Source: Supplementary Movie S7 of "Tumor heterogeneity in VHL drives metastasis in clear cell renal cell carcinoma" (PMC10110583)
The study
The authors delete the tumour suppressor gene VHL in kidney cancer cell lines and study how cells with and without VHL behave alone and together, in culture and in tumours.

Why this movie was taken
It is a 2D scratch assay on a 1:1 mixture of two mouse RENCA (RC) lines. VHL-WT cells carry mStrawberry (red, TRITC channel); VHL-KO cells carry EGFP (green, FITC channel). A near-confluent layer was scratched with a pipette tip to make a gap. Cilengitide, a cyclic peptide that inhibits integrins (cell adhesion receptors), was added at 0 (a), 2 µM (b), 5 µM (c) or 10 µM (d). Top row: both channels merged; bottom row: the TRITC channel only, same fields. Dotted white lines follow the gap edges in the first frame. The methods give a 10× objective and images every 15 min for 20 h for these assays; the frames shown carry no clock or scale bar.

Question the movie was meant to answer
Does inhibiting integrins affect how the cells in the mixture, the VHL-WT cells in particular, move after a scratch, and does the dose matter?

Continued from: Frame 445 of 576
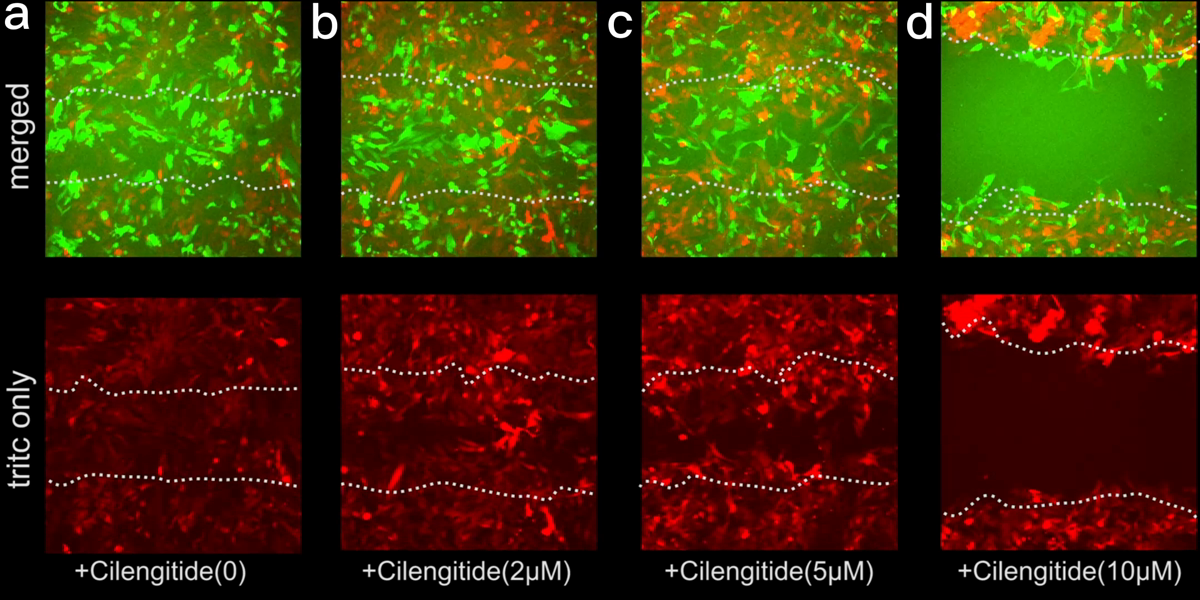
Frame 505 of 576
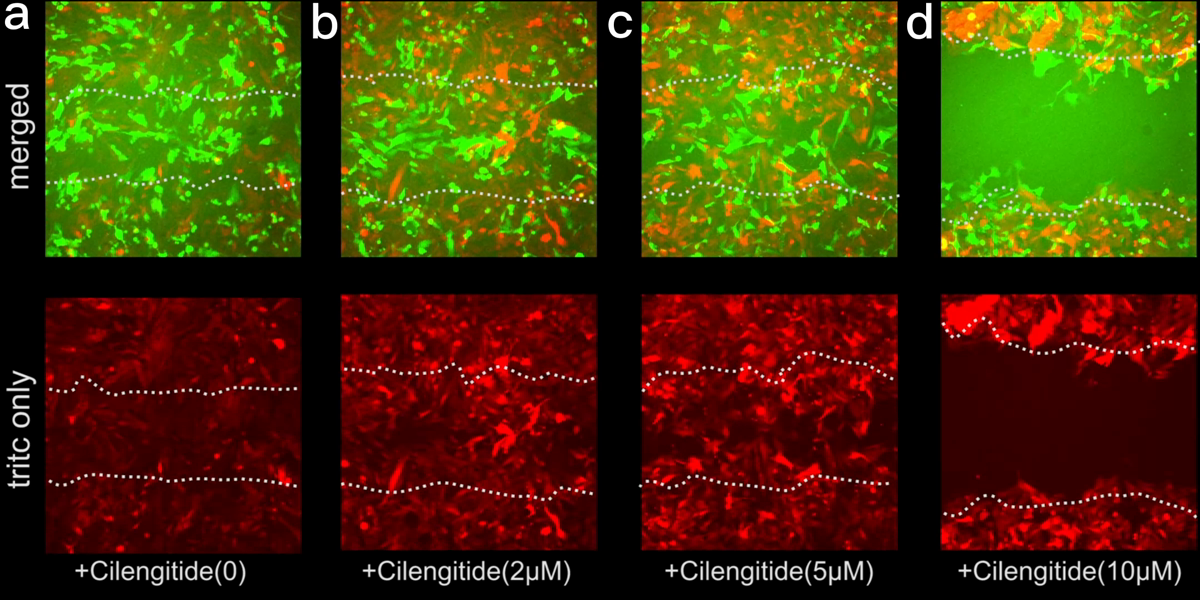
At 5 µM, VHL-WT cells are now filling the wound alongside VHL-KO cells. The front that lagged on one side deepens most, separate and often elongated VHL-WT cells reach well past both starting lines, one broad cell among them, and the VHL-WT-poor strip between them narrows. Cilengitide at this dose therefore seems to delay VHL-WT crawling more than abolish it. Unblocked integrins or newly deposited matrix probably supply the grip, though fading drug activity would look similar.

At 10 µM, VHL-KO cells along one margin broaden past the line. A branched cell there thins, then gathers into a more compact body farther into the gap, with a process still trailing; this time protrusion leads to some real displacement. VHL-WT cells push slightly farther beyond the same line, but the larger clumps only remodel, and the wound stays wide open.

At 2 µM, the VHL-WT cluster realigns its arms among crowded VHL-KO cells without clear advance. Untreated cells only rearrange.

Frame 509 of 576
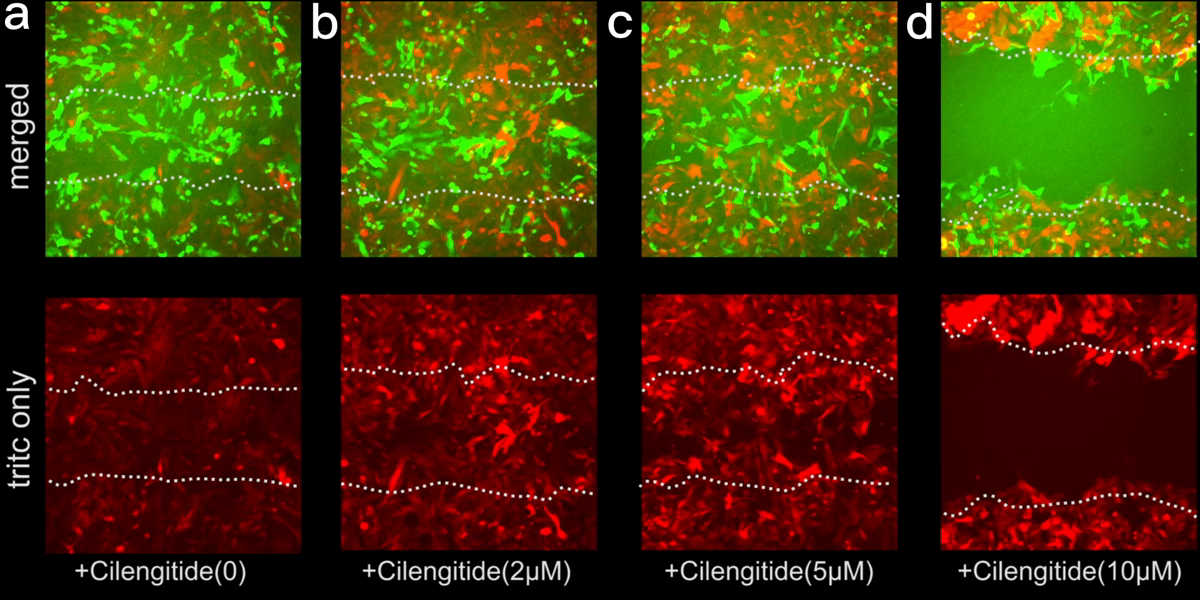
The cells make only small shape adjustments, and no margin advances or retreats at any dose. The views are about one acquisition step apart, 15 min at the stated rate, so the stillness does not test integrin dependence.

At 10 µM, the compact VHL-KO body in the gap and its slender, forked process keep their places. The ground gained earlier is therefore held for now, though the process could belong to a second, thin cell beside it. VHL-WT cells also stay just past that line while the larger clumps hold. The EGFP-channel dimming includes the cell-free gap, so it reports background, not VHL-KO expression.

At 5 µM, the broad VHL-WT cell near one margin adjusts its outline slightly without clear displacement, as do the arms of the VHL-WT cluster at 2 µM. Both groups probably keep remodelling their edges between slower steps. Untreated cells stay intermingled across the bridged wound.

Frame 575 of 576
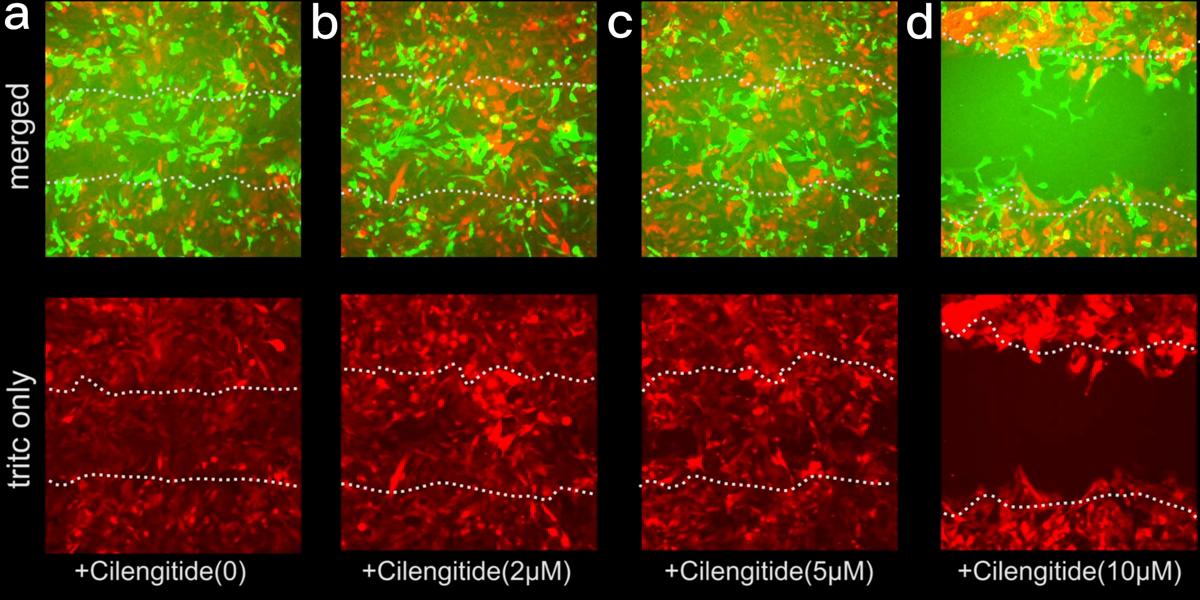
Cilengitide-treated cells of both genotypes are still gaining ground, more slowly at the highest dose. At 10 µM, a branched VHL-KO cell now lies well clear of one margin and others stretch in from the opposite side. VHL-WT cells have spread past both lines as a shallow, irregular front, some drawing out points into the gap, so traction has partly returned, yet the wound stays wide open.

At 5 µM, VHL-KO cells radiate across the middle with many VHL-WT cells among them, so the wound is bridged by both. At 2 µM, the VHL-WT cluster pulls in its arms while more VHL-WT cells fill the space behind it, probably a crowded column rather than a failing one.

In the control, a field-wide TRITC rise makes the dim VHL-WT spindles already sharing the wound easier to see; it does not report a late entry. Overall, the dose appears to set the delay for both genotypes, with VHL-WT cells usually trailing at first. Single fields, unequal gaps, cell division and possible toxicity limit that conclusion.

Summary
In these mixed layers, cells at a scratch crawl into free space by gripping matrix through integrins, and cilengitide blocks mainly αvβ3 and αvβ5. The movie holds 241 acquired images, about 60 h at the stated 15 min interval; a 20 h span would need 5 min imaging, so times are given as frames. Untreated cells of both genotypes invaded by frame 77; VHL-KO cells bridged the gap by 217, with dim VHL-WT fronts close behind.

At 2 µM, invasion was slower. A VHL-WT column neared mid-gap by 289, then paused as its leading cell probably divided (353–374). At 5 µM, the layer opened into holes by 77, re-spread by 145 and advanced from about 217. Both genotypes were well into the gap by 443 and filled it by 575. At 10 µM, contraction began within the first acquisition step and gathered both genotypes into clumps, probably because contractile tension exceeded grip. They partly re-spread and passed both lines only shallowly by 575. Recovery probably used unblocked integrins or new matrix, though fading drug activity fits too.

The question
Yes for the mixture, and dose matters. By frame 145, taking each field as about 0.8 mm wide, VHL-WT edges had advanced on average roughly 60, 40, 10 and −15 µm at 0, 2, 5 and 10 µM, and VHL-KO edges roughly 95, 75, 20 and −15 µm. These are edge displacements, so the wider 10 µM gap does not explain the trend.

VHL-WT cells are therefore affected, but so are VHL-KO cells, and selectivity for VHL-WT cells is not shown. Dim mStrawberry probably makes the control VHL-WT advance an underestimate. VHL-WT cells divide at 5 µM, so later filling is not migration alone. Single fields leave toxicity unresolved.

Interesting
First, the layer retracts and then partly re-spreads under drug (1–77, then onward). In mesothelioma cells, cilengitide causes detachment from plastic but not from collagen [PMC3940880], so these cells may switch to β1 integrins or deposit new matrix; recovery is clear, its cause uncertain. Replenishing cilengitide, blocking β1 and adding a ROCK inhibitor would separate drug decay, compensation and tension.

Second, VHL-KO cells usually enter first, but VHL-WT cells follow in the control and at 2 and 5 µM. In a companion movie, VHL-WT cells alone hardly advance, whereas those mixed with VHL-KO cells do. Other work reports that VHL-null cells promote VHL-positive cell migration through soluble factors such as periostin [PMC10743428], whose adhesive effect in oral cancer cells is hindered by antibodies to αvβ3 and αvβ5 [PMC2360586]. Cilengitide may block that aid as well as general grip; this movie cannot separate them. VHL-WT cells alone with drug, with or without added periostin, would test it.

Third, at 2 µM the VHL-WT column stops near mid-gap where its leading cell probably divides, and its progeny and neighbours then branch among VHL-KO cells (361–445). Division, crowding or contact could each hold it there; this is one group, so confidence is low. Pure VHL-WT wounds, nuclear tracking and a division block at the same dose would distinguish them.

